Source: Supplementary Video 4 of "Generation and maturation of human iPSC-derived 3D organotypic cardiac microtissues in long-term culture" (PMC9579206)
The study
The authors differentiate human induced pluripotent stem cells towards heart lineages in a flat layer, dissociate them on day 15 and let them aggregate without a scaffold into 3D cardiac microtissues. They keep these in culture for weeks to months and examine their cell types, structure, metabolism and response to drugs.

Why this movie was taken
It belongs to a set of before (t=0) and after (t=1) recordings for a test of heart-acting drugs (isoproterenol, verapamil) at about day 50. This is the control at t=1, with no active drug; the methods describe controls as medium with solvent only (DMSO or methanol), and which one was used here is not stated. Single panel, transmitted light on a confocal microscope at 37 °C, no fluorescent marker; dark areas are where less light passes. The methods give recordings equivalent to 60 frames per second for 15 s; no clock is printed. The exact iPSC line is not stated for this movie. Scale bar 200 µm.

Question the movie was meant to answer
Does the control tissue move during the recording, and if so where, how much, how often and how regularly?

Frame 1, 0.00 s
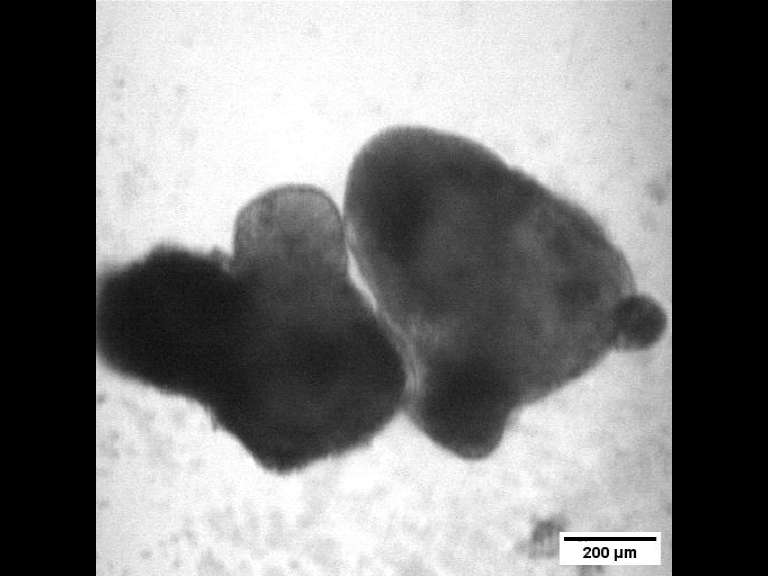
These are human cardiac microtissues, self-assembled without a scaffold from iPSC-derived cells and, at about day 50, probably a mix of cardiomyocytes with stromal and other non-muscle cells. In such tissue, pacemaker-like cardiomyocytes normally depolarise spontaneously and gap junctions pass the action potential on. Calcium entering through L-type channels then triggers more release from the sarcoplasmic reticulum, so sarcomeres shorten, and calcium reuptake lets them relax. The paired drugs push this chain in opposite directions: isoproterenol through beta-adrenergic receptors, verapamil by blocking L-type channels. This tissue gets solvent-only medium, so it should report the intrinsic beat, its rate, regularity and spread.

The tissue is intact and compacted into two lobed bodies, each roughly 600–700 µm across, pressed together along a narrow cleft. The left body is nearly opaque, so its cells are probably stacked thicker or packed more densely, though a necrotic core could also darken it. A paler, smooth-edged dome rises from it and may be thinner or fluid-filled. The right body transmits light unevenly and carries a small round bud about 110 µm wide. Whether the two bodies are electrically coupled across the cleft cannot be told from contact alone. One frame also cannot show whether the muscle is contracted or resting; the displacement of these edges will.

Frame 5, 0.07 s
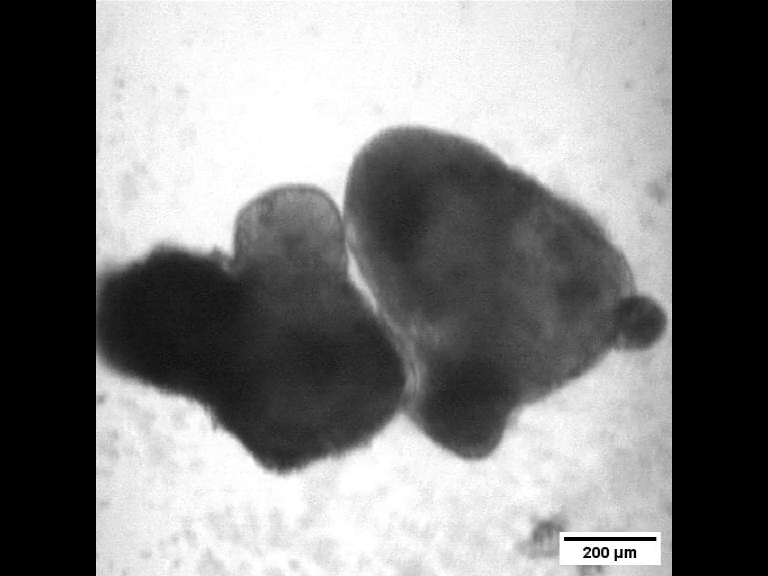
The microtissue shows no measurable shortening over these 0.07 s, so no contraction upstroke is visible in this window. Both bodies, the pale dome and the small bud hold their outlines, and the cleft between the bodies neither widens nor closes. The slight brightening also affects the cell-free medium, so it reflects illumination rather than the tissue thinning.

The stillness says little about the rhythm yet. In other iPSC-derived cardiac tissues, a twitch usually takes a few hundred milliseconds, with beats often a second or more apart, so this interval covers only a small part of a cycle. The cardiomyocytes are most simply in diastole, with cytosolic calcium low and few cross-bridges engaged, while any pacemaker-like cells drift toward threshold. A brief standstill at peak shortening, or a tissue that is not beating at all, would look the same here.

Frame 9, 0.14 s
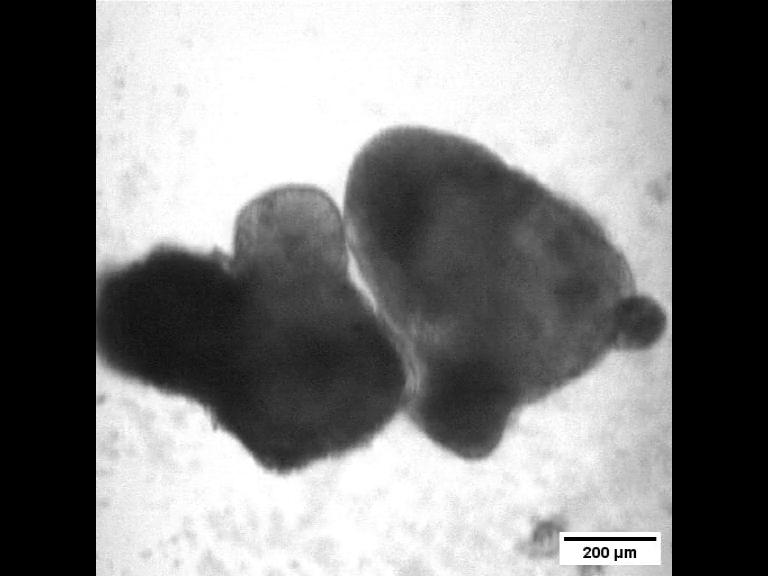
The microtissue remains mechanically quiet, with no coordinated shortening or relaxation over this interval. The outer margins of both bodies, the pale dome, the cleft and the small bud keep their positions. Slight differences along the ragged lower margin of the darker body are no larger than frame-to-frame flicker, so they do not show a local twitch.

The stillness now spans about 0.14 s, which makes a pause at peak shortening less likely. In other iPSC-derived cardiac tissues, peak shortening is usually brief and soon gives way to visible relaxation. The cardiomyocytes are therefore probably at diastolic calcium, with their sarcomeres relaxed, either between beats or not beating at all. Transmitted light reports only movement, so subthreshold pacemaker depolarisation, or calcium release in too few cells to pull on this compact mass, would go unseen.

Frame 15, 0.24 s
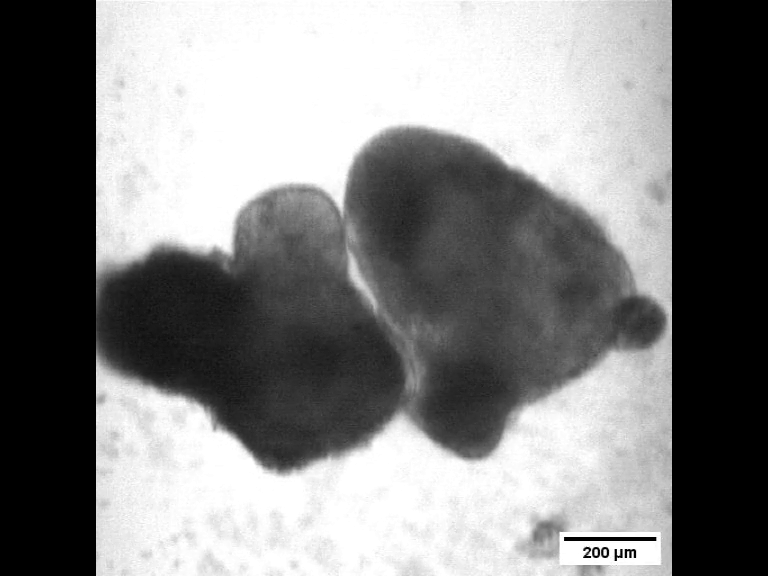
Neither body of the microtissue shortens or relaxes over this tenth of a second. The margins of the dense body, the pale dome, the cleft and the small bud all keep their places, and the dense body changes by no more than the flicker between neighbouring frames.

The quiet spell now covers about 0.24 s. In other iPSC-derived cardiac tissues, a twitch held at its peak would usually have begun to relax visibly by now, so diastole, or no beating at all, fits better than sustained contraction. If this is diastole, SERCA and the sodium–calcium exchanger are probably keeping cytosolic calcium low, leaving few cross-bridges to pull on the tissue. A normal pause between beats can last much longer than this, so the stillness does not yet show that the control is quiescent. With both bodies at rest, it also says nothing about whether they share a pacemaker.

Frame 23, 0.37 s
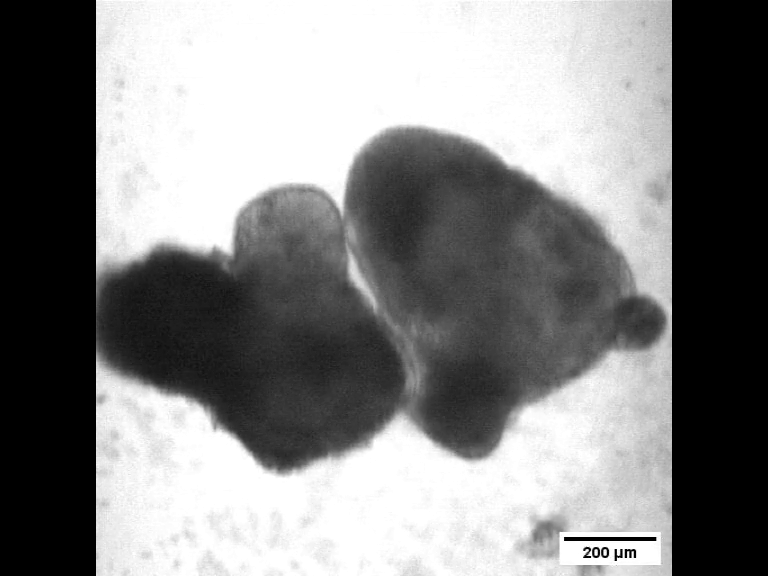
The microtissue stays mechanically at rest, with no twitch starting in either body. The dome's thin, sharply defined rim is where a pull from the dense tissue below would show most easily, and it keeps its height and width. The cleft and the bud's attachment also hold still. Small changes in tissue darkness come and go without any edge moving, so they do not indicate shortening.

The quiet now spans about 0.37 s, comparable to a whole twitch in many iPSC-derived cardiac tissues. A full contraction and relaxation is therefore unlikely to have been hidden at a plateau, and a rapid, continuous rhythm of visible beats becomes less likely. A slower rhythm of around one beat per second or less would still fit, as would cardiomyocytes that are not firing, or that fire too weakly to deform this thick, partly non-muscle mass. Solvent exposure cannot be blamed from this recording alone, without the matching one at t=0.

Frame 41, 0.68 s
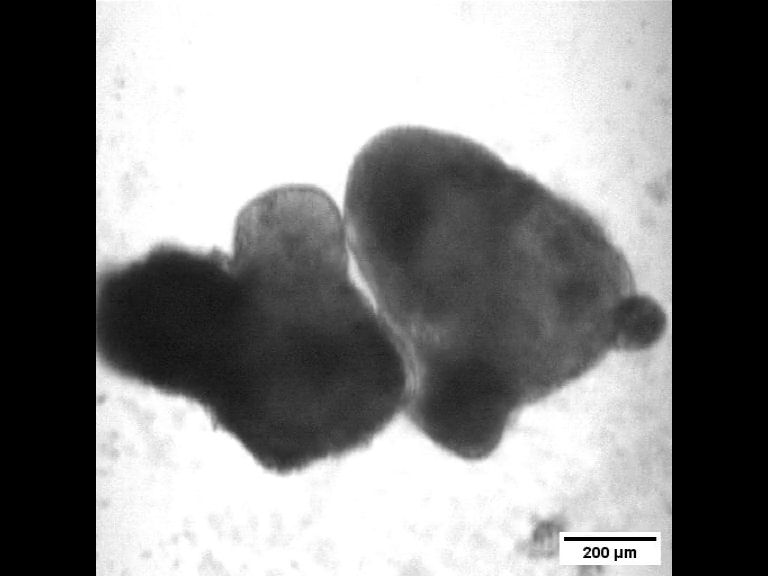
The microtissue stays mechanically at rest, and no twitch passes through either body in these 0.3 s. The paler flank of the right body, between its crest and the bud, keeps its outline and its internal dark patches hold their spacing. A contraction wave, even a local one, should have shifted those patches against each other. The dome and cleft are also still, and the slight brightening extends into the cell-free medium.

The quiet now spans about 0.68 s, so a regular visible beat faster than roughly 90 per minute no longer fits. Allowing for the time a twitch itself takes, the rate is probably nearer 60 per minute or lower, if the tissue beats at all. In a slowly beating tissue, pacemaker-like cells would now be drifting toward threshold through inward currents such as the funny current and sodium–calcium exchange. Silent cardiomyocytes, or ones too weak to deform this mass, remain equally possible.

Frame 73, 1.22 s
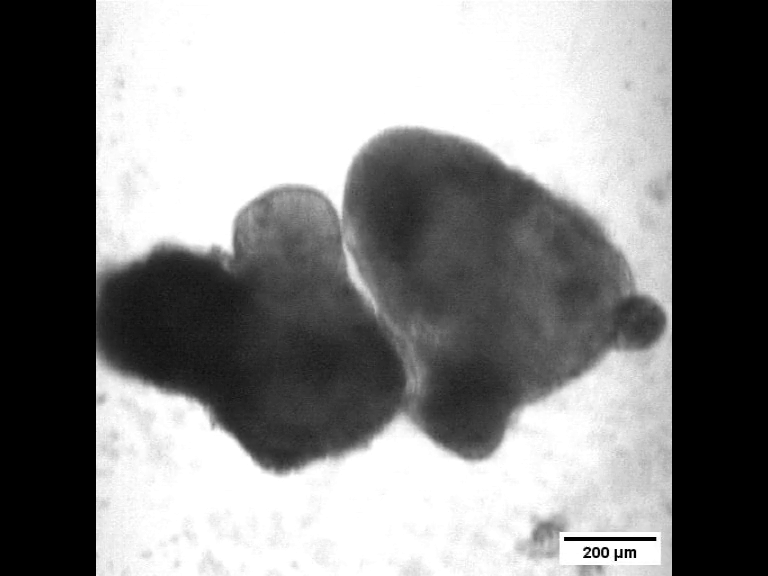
The microtissue begins its first visible twitch, ending the rest that lasted to about 1.14 s. By 1.22 s the top of the pale dome has leaned about 5 µm toward the dense left body and dropped nearly 3 µm, and the dense body's lower outer margin has moved about 4 µm outward. Debris in the medium stays put, so the stage did not move. The change, over less than 0.1 s, fits active shortening far better than slow tissue remodelling.

Cardiomyocytes in the dense body have probably fired, with L-type calcium entry triggering sarcoplasmic reticulum release and cross-bridge force that distorts the whole body and bends its compliant dome.

The right body starts in the same few hundredths of a second. Its upper cleft-facing edge moves 3–4 µm toward the dense body while its lower lobe moves about 2 µm away and the bud barely moves. Opposite motion at its two ends looks like a tilt, so this body may be carried by its neighbour, although its own contraction is not excluded.

This makes a silent tissue unlikely and favours the slow-beating explanation. One onset gives neither a rate nor proof of coupling between the bodies; relaxation should follow if this is a beat.

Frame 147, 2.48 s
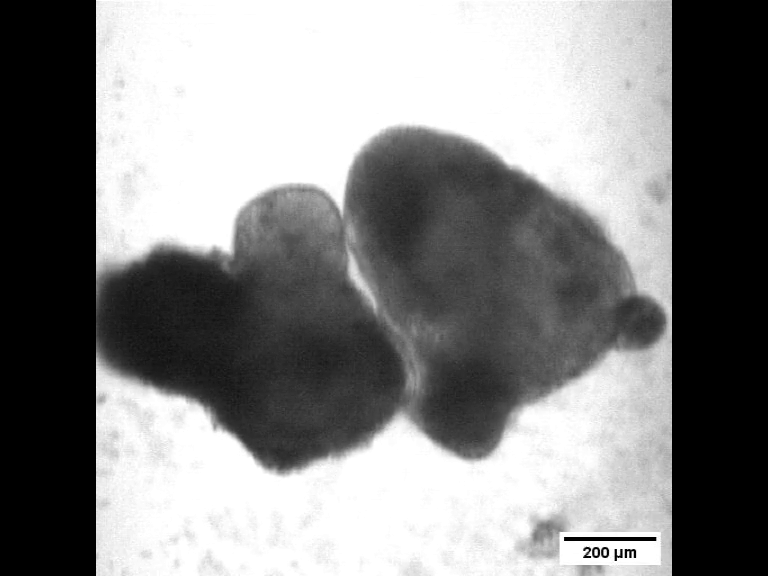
The microtissue completes one twitch and returns to diastole, confirming that the movement at 1.22 s began a beat. The dome is pulled down toward the dense body by about 9 µm at 1.39 s, has largely risen again by 1.65 s and is back at its resting shape by about 1.85 s. The full cycle therefore takes roughly 0.6 s. This reversal fits elastic recoil as SERCA and sodium–calcium exchange lower cytosolic calcium and cross-bridges detach; no lasting deformation remains.

The dome and the cleft margin beside it then hold still to 2.48 s. No second onset is seen for about 1.3 s after the first, so if the beat is regular its rate is below about 46 per minute, slower than the earlier estimate. A second twitch is needed to judge regularity.

The right body tilts by about half a degree and returns. Its upper cleft-facing edge moves up to about 5 µm and its lower lobe about 3 µm the other way, but its outline scarcely changes shape. The dense body, by contrast, visibly deforms. The active muscle therefore probably lies mainly in the dense body, with the right body rocked across the cleft, though weak contraction of its own remains possible.

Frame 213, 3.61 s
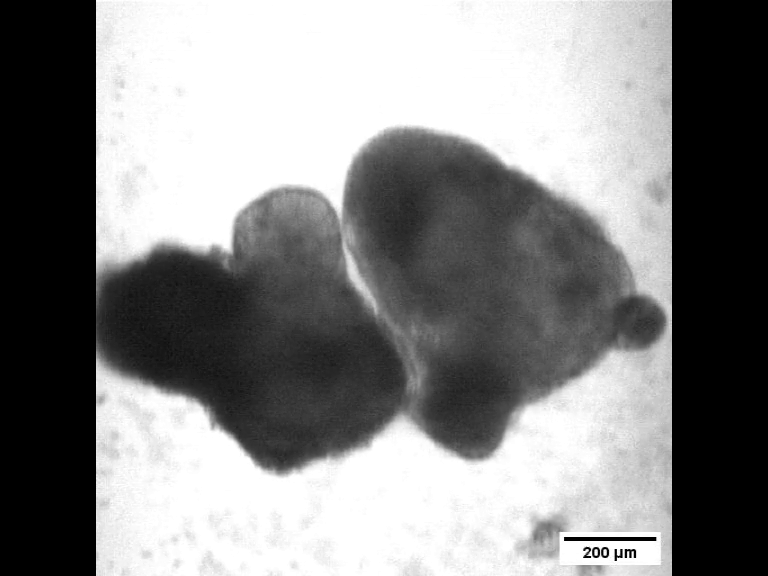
The microtissue begins a second twitch, so the first was part of a repeating beat. It stays in diastole through 3.42 s. By 3.61 s the dome has become rounder and leaned toward the dense left body, its cleft-side margin shifting by about 5 µm while debris in the medium stays put.

The two onsets are about 2.2–2.5 s apart, giving roughly 24–27 beats per minute. With a twitch of 0.5–0.7 s, the muscle spends about three quarters of each cycle at rest. Slow pacemaker depolarisation, rather than slow relaxation, therefore probably sets this rate.

The dome deforms in the same direction as before, which suggests that the same muscle is recruited again. The right body's crest and cleft-facing edge also shift by a few micrometres in the same interval, which fits either electrical coupling or passive dragging. One interval gives a rate but not its regularity; a third onset near 5.8–6 s would support a steady rhythm.

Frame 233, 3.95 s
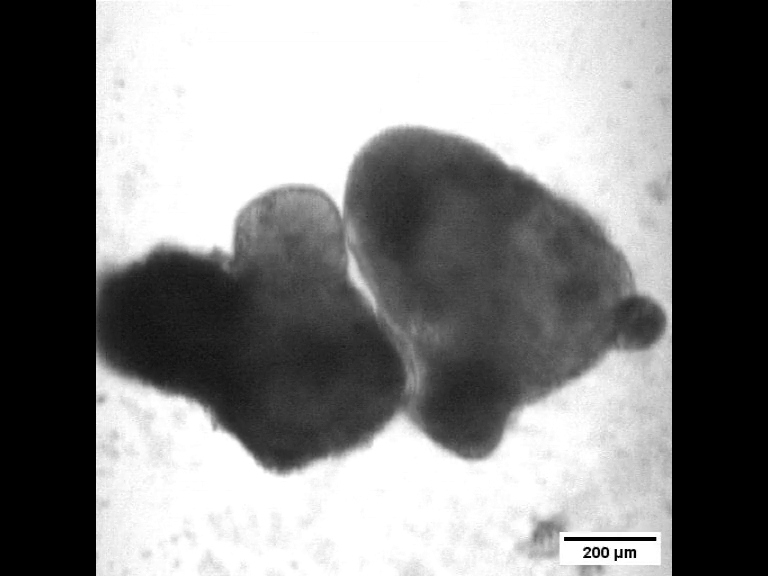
The microtissue passes the peak of its second twitch and relaxes. The dome is lowest at about 3.72–3.74 s, roughly 9 µm down, then rises and swings back toward the right body. By 3.95 s its top has climbed about 4 µm since 3.61 s and its cleft-side margin has moved about 3 µm outward, so most of the deformation is undone. Calcium reuptake into the sarcoplasmic reticulum and extrusion by sodium–calcium exchange are probably releasing the cross-bridges, with stretched matrix and non-muscle tissue adding elastic recoil.

The peaks lie about 2.35 s apart, which supports a rate near 26 per minute, and most of the recovery takes about a quarter of a second, much as in the first beat. The muscle therefore seems to handle calcium similarly in both beats, although displacement cannot measure calcium directly.

The right body tilts back as one piece: its upper cleft-facing edge returns by about 3–4 µm, its lower lobe by about 3 µm in the opposite direction, and its bud stays almost still. That again favours passive rocking without excluding electrical coupling.

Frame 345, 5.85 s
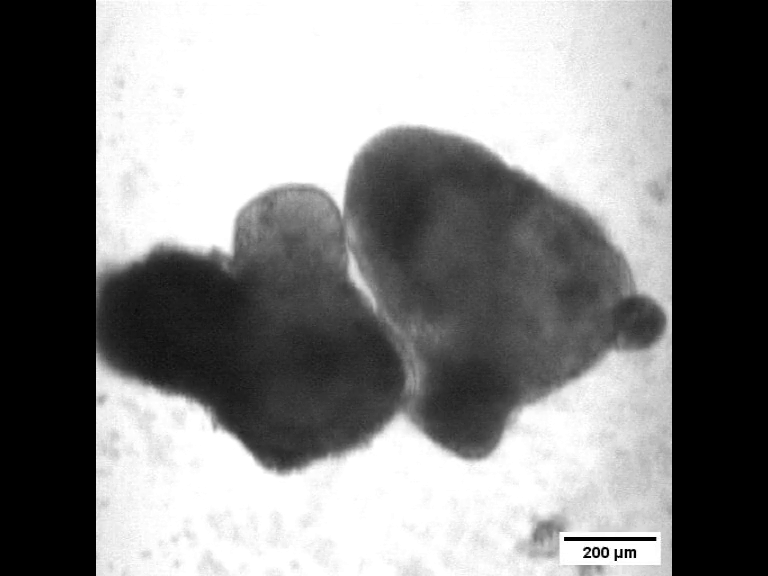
The microtissue finishes relaxing after its second twitch and then spends nearly all of this interval in diastole. By 4.27 s the dome has regained its resting shape, and dome and cleft margin then hold still through 5.85 s. The muscle recovers fully rather than keeping residual tension, which fits calcium being cleared well before the next beat. No smaller or partial twitch interrupts the pause.

The second beat began at about 3.5 s, so the second onset-to-onset interval is already at least about 2.3 s, nearly equal to the first. That fits the slow rhythm near 26 per minute and argues against paired or early beats, though regularity still needs the third onset. The right body is as still as the dome, so it makes no separate contraction of its own in this pause. The next beat is due about now, with pacemaker-like cells probably nearing threshold.

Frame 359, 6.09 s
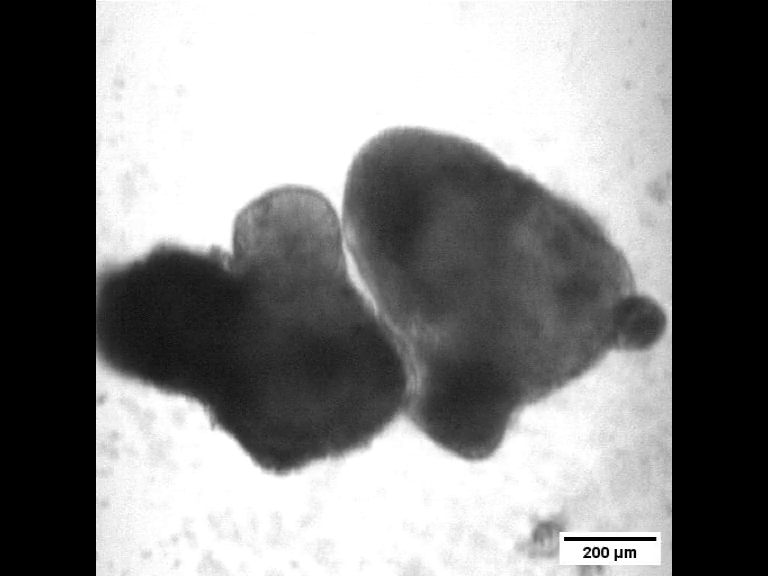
The microtissue starts a third twitch. The dome holds its diastolic shape through 5.97 s, then begins to round and lean toward the dense left body by 6.05 s. By 6.09 s its top has dropped about 4 µm and leaned 5–6 µm, while debris stays put. Pacemaker-like cells have probably reached threshold and calcium-triggered cross-bridge force is rising, with the same muscle likely pulling in the same direction as before. Lean leads and the drop in height follows, as in the first two beats.

Onset intervals are about 2.3 s, then 2.5 s, averaging near 2.4 s or 25 beats per minute. The rhythm is therefore roughly regular so far. The slightly longer second pause is what small variations in diastolic depolarisation would produce.

The right body's crest and cleft-facing edge also move by a few micrometres, starting within about 0.03 s of the dome, while its lower lobe moves about 3 µm the other way. So close a start excludes separate, unsynchronised pacing, but a mechanical tilt and an electrical impulse crossing the cleft would both look this prompt.

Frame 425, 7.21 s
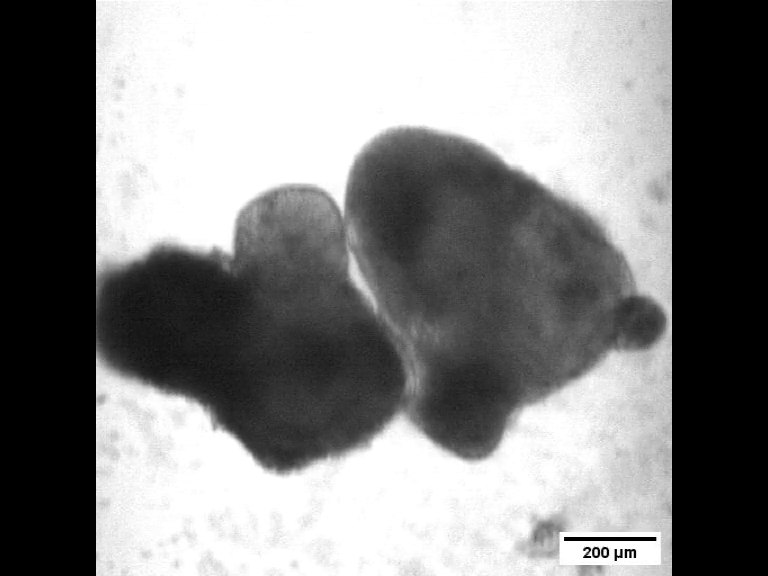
The microtissue completes its third twitch and relaxes. At 6.28 s the dome's top is still pulled down by about 7 µm, while its cleft-side margin has already swung most of the way back. By 6.46 s its height is largely restored. The lean also began before the drop in height, so the two are successive parts of each contraction, probably from muscle regions acting out of step or the compliant dome's own slower vertical recoil.

The twitch again takes roughly 0.6 s, so calcium removal and cross-bridge release probably proceed much as in earlier beats. Relaxation this time runs into a slow creep: by 7.21 s the dome and the right body's upper end rest about 1.5–2 µm farther from the dense body than before, while debris stays put. This is too slow for a twitch. The bodies may be resettling against each other, or background tension may be changing.

No early beat follows; a steady rhythm would bring the next onset near 8.4–8.5 s.

The right body's upper cleft-facing edge swings back about 4 µm and its lower lobe about 3 µm the opposite way, with the bud nearly still. It therefore rocks almost rigidly, by about half a degree, and its upper end does not bend separately. Traction from the adjoining dense body is the simplest cause.

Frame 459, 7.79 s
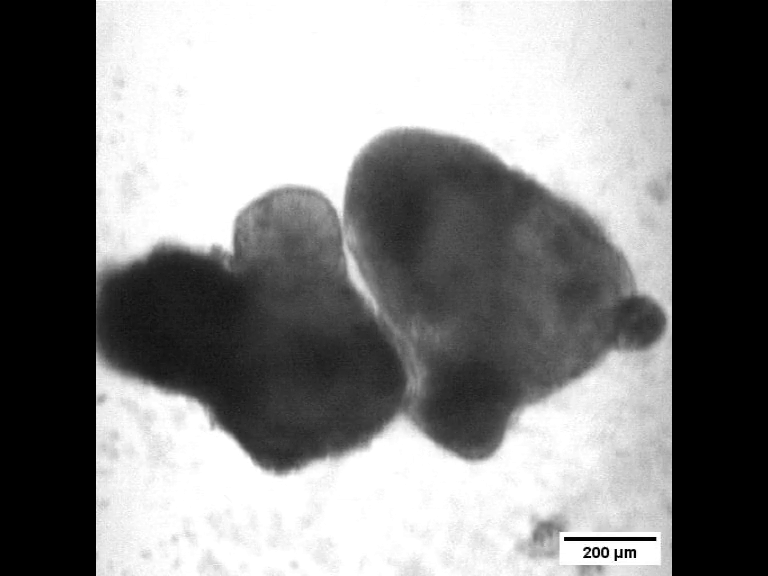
The microtissue starts a fourth twitch well ahead of schedule. It stays in diastole through 7.69 s, then by 7.79 s the dome rounds, its top drops about 4 µm and leans about 6 µm toward the dense body, with its cleft-side margin following by about 4 µm, while debris stays put. The third-to-fourth onset interval is only about 1.7 s, roughly 30% shorter than the previous two, so the onset expected near 8.4–8.5 s does not hold and the rate varies from beat to beat.

With twitch duration little changed, the shortening falls mainly on diastole. Pacemaker-like cells may have reached threshold sooner, a competing pacemaker site may have fired first, or spontaneous sarcoplasmic reticulum calcium release may have triggered an early beat. The slow creep of the resting position began just before this early beat; stretch can influence beating in cardiac tissue, but one coincidence does not show a link. The dome bends in its usual direction, so much the same muscle is probably recruited wherever the impulse began.

The right body's upper cleft-facing edge shifts about 4–5 µm the same way and its lower lobe about 3 µm the other way, with no visible delay. Following the early beat too is expected of both electrical coupling and dragging, so it does not separate them.

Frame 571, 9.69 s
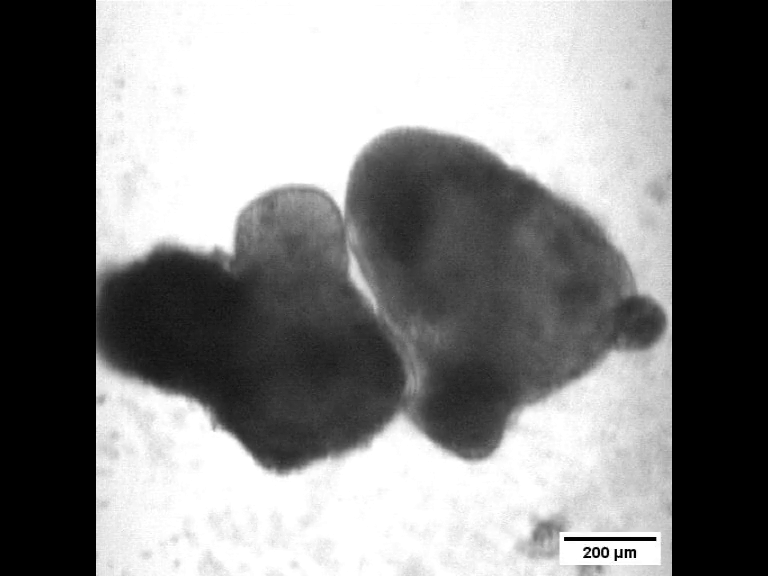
The microtissue recovers from its fourth beat, rests briefly and fires a fifth beat even earlier. The dome is nearly restored by 8.11 s and rests from 8.42 to 9.06 s. Motion starts again at about 9.2 s, and at 9.37 s the beat is at its height: the dome's top is flattened and pulled down by about 8 µm, while its lean, which rose first, is already about half undone. Lean running ahead of height is familiar from earlier beats, so much the same muscle is probably recruited. By 9.69 s nearly all the height is back as cross-bridges release.

The fourth-to-fifth onset interval is about 1.5 s, or 40 beats per minute, against about 25 at first. A single premature beat often leaves a longer pause in heart tissue; none appears here. That favours faster diastolic depolarisation or a quicker pacemaker site taking over, though runs of triggered beats remain possible. Relaxation is complete between beats, so calcium clearance still keeps pace.

The slow creep has meanwhile levelled off, leaving the dome and the right body's upper end resting about 2.5–4 µm from where they began. The cause of the acceleration is not visible, and more beats are needed to tell whether it is sustained.

